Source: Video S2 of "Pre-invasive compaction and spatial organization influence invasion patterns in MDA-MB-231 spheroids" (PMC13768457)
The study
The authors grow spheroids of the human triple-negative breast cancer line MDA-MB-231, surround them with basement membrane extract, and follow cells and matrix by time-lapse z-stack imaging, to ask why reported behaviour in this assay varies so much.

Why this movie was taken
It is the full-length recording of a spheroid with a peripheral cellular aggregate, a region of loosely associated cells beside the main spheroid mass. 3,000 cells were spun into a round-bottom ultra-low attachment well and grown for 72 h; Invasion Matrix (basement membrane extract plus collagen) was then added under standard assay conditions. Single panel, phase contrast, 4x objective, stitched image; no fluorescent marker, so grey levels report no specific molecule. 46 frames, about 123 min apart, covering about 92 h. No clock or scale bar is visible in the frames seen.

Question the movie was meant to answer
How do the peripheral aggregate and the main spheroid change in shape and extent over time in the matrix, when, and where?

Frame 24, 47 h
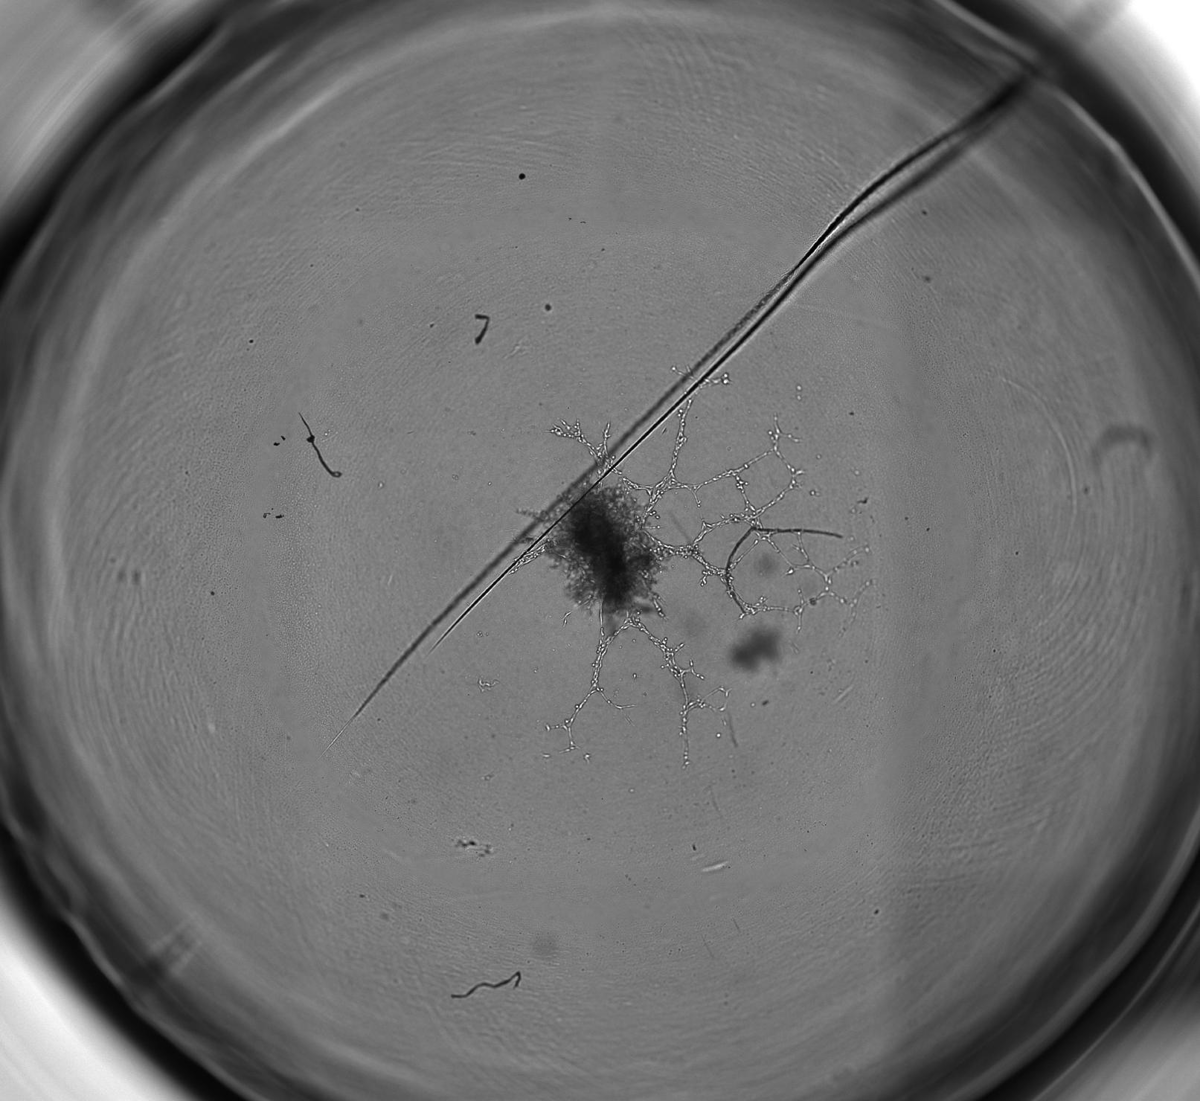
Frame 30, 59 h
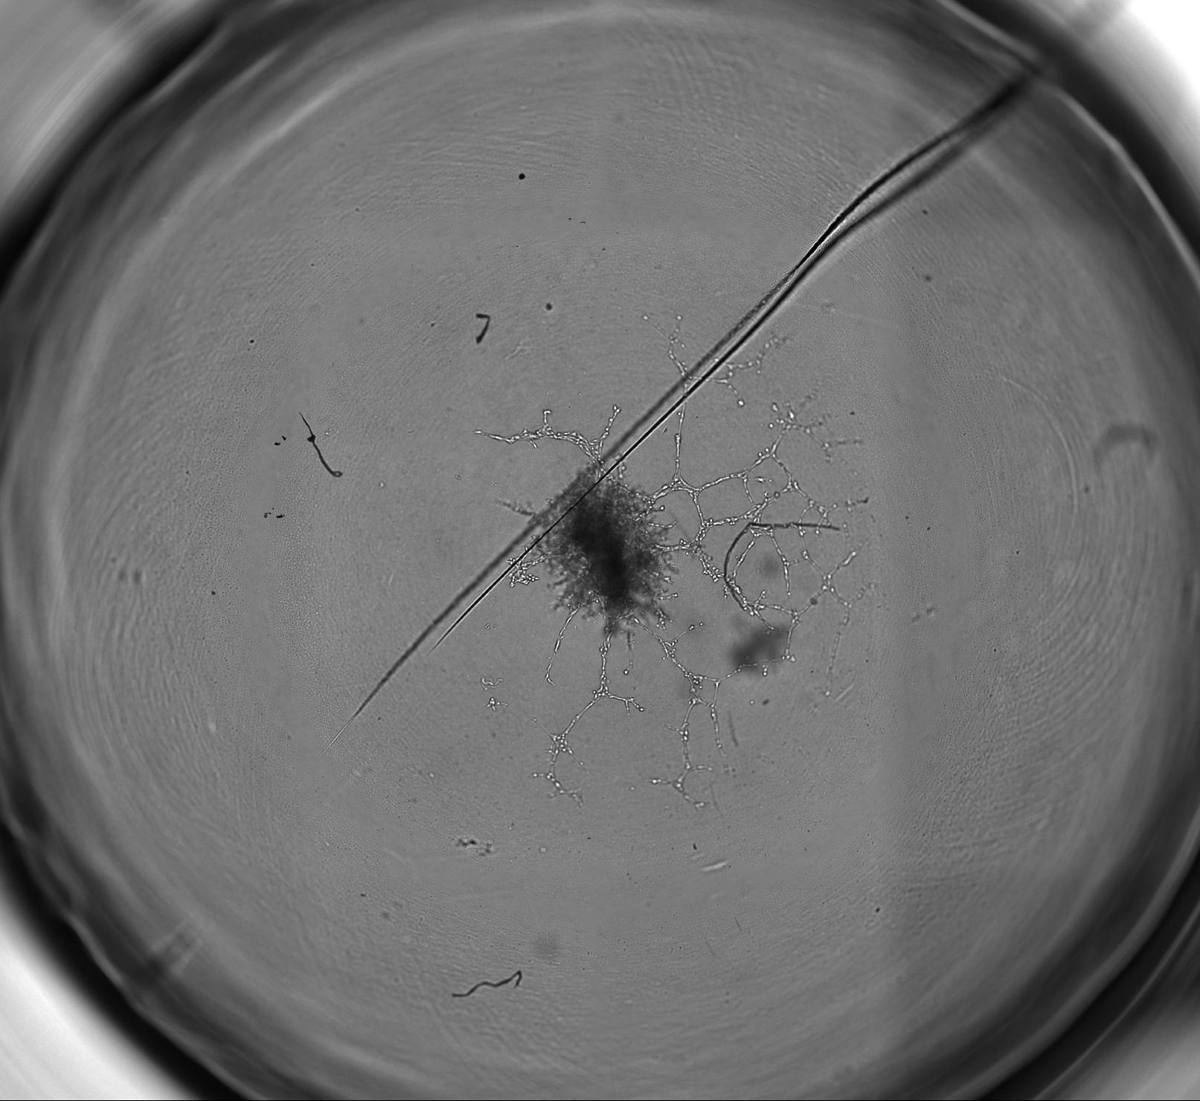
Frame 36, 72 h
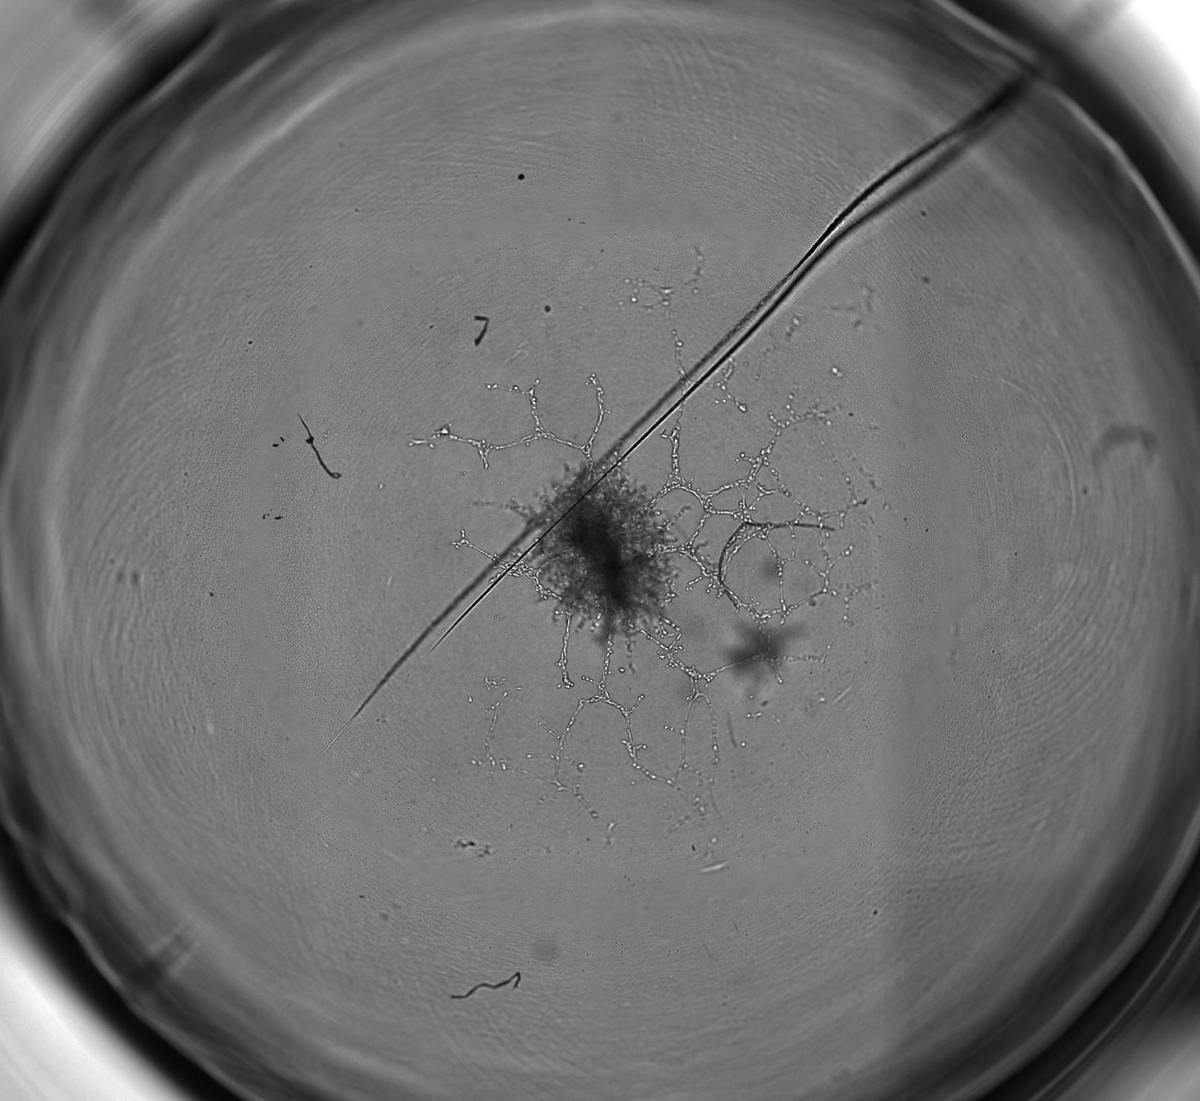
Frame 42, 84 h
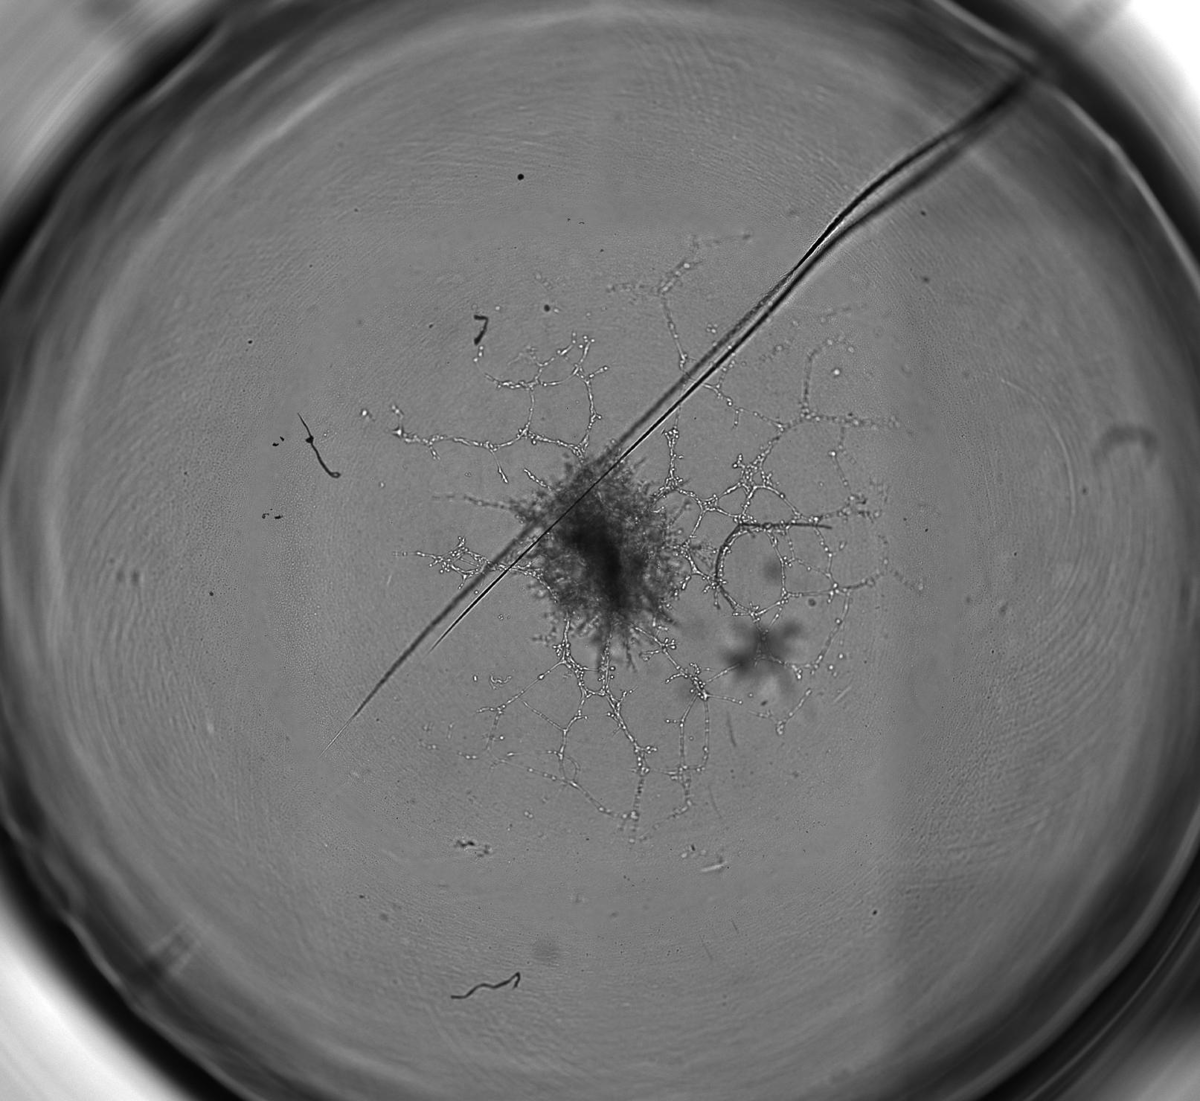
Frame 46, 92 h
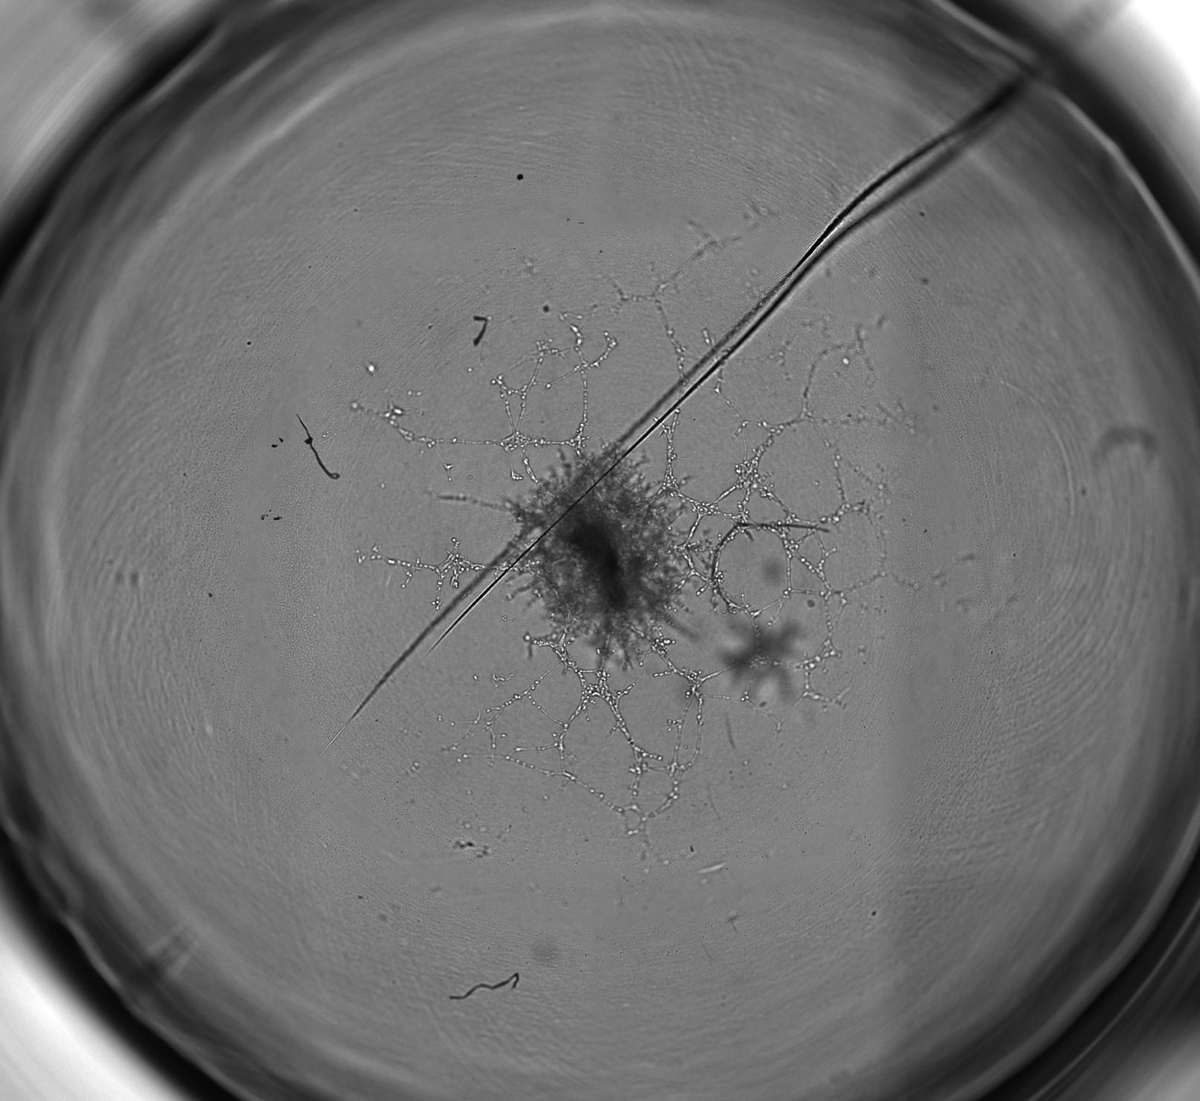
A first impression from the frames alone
Isolated cell-like objects persist ahead of the front, change shape and seem to become several. Seen: a faint elongated object or pair appears at 57-59 h, far beyond the last visible chain. It is absent or undetectable in the earlier sheets. A similar object can be picked out in the same area in most later sheets. It shifts position and orientation, looks forked or V-shaped at about 80 h, and by 86-92 h there are several separate blurred pieces. Note 6 mentioned the pair only briefly. Known: MDA-MB-231 cells can move singly and divide in this period. Inference: these may be pioneer cells that outran or bypassed the chains and are founding a satellite group. The abrupt appearance across a wide gap makes migration within the focal plane unlikely, so arrival from another depth, or slow entry into focus as cells climb the curved well floor, is more likely. If real, a two-dimensional measurement of invasion front would misjudge both its distance and its mode.

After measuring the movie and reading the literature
A tumour cell outruns its invading chain
In one sector of one well, a cancer cell leaves the tip of an invading chain about 50 h into the recording, crawls ahead at roughly 45 µm/h, probably divides, and stays apart from the network for about 40 h.

What could not be tested comes first: there is no nuclear label and no raw z-stack for this well, so division, fine tethers and depth remain inferences. A contrast test for cells climbing the rising well floor was irregular and settles nothing.

What is seen is one lineage in one sector of one well. Strong blobs occur in all 21 frames from 26 to 46, against 4 blobs in 63 early region-frames. They elongate, turn, round up and travel while nearby specks stay fixed, so they are cells rather than debris.

The first reader's account of their origin is wrong. They do not appear abruptly at 57 h. At 49 h a cell at the tip of the chain by the curved fibre points outward; at 51 h it is 52 µm clear; by 53-57 h it stands alone. Migration within the displayed plane explains this better than arrival from another depth. The lead cell covers 740 µm net in 37 h, median 44 µm/h, with one backward stretch. Its scale is borrowed from Video S3.

The rise in number is probable, not shown. There are three bodies at 86 h, when the nearest strand is about 370 µm away, against one at 51 h. But the count is uneven: two parts are visible before the apparent first split, and touching cells read as one at 66-70 h and again at 88-90 h. Most extra pieces at 86-92 h come from a strand that has just broken from the chain.

The companion movie gives one similar sequence, judged by eye: cells ahead of a chain, one rounding, two round bodies, then contact with the chain, which later breaks again. The third movie could not be scored.

The paper does not describe this in the text read; it calls invasion in this matrix cohesive and reports dissociation only without it. It does concede that movement along the substrate cannot be excluded. Figure images were unavailable to me.

Biologically this is ordinary. MDA-MB-231 cells escape spheroids singly in permissive collagen, and single cells commonly rupture from strands. What is left is one followed case in this commercial matrix. The practical warning is also narrow: in this sector the outermost cell lay 155-548 µm beyond the connected network at f27-42, but in other directions the network reached as far, so a whole-well maximum radius need not be misjudged.

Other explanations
1) Arrival from another depth (the reader's preference). For: blurred objects. Against: stepwise path from the tip at f25-29. 5-8%.

2) Drifting debris. Against: shape and number change, net outward motion against inward matrix pull, fixed specks. Under 2%.

3) Visible part of a continuous chain. For: later chains also blur beyond x about 880, and a fine tether could be invisible at 4x. Against: no link f27-45, changing direction. 5%.

4) Seam artefact (x about 880-920). Against: the group reaches x about 1010 and static features do not move. Under 1%.

5) Two or three cells left together and only separated later, so no division. For: two parts at f27-28, count returns to one. Against: one compact blob at f26 and f29, three at f43. 30%.

6) Newcomers. Correct for most pieces at f44-46.

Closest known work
Nearest: PMC8564056 (opened, passages). MDA-MB-231 spheroids in collagen lose single cells, counted over days 0-3; escape at 1-2 mg/mL, mainly collective invasion at 3-4 mg/mL. Same: cell line, spheroid, individual escape. Differs: pure collagen; escape from the main mass. Left as new here: only one followed case of shedding from a chain tip in BME plus collagen, with probable division.

PMC12410839 (opened, passages): ruptures from invading strands are mostly single cells; microchannels, 18 h, no division in the model. This already covers shedding from strands.

PMC6971071 (opened, passages): detached cells are a standard spheroid-assay count; some LLC1 cells detach and merge back, which resembles the joining idea.

PMC6176993 (abstract only): collective to single-cell switch in mouse breast tumours.

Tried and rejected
Census of all objects more than 25 px from the network: 0-3 early to 34 (main) and 26 (companion), but it includes broken network and static residue; S3 jumped between 0 and 9. Not used as a cell count. The same call gives network reach of 2.2-2.5 mm at f31-46, as far as or farther than the lead cell (2.0-2.5 mm); the mask includes the moving long fibre and is capped by the analysis disc, but it speaks against any claim that the cell outran the whole network. Contrast against position was irregular. The first threshold detector flagged static texture and was replaced. A search on round-bottom-well substrate effects found nothing close.

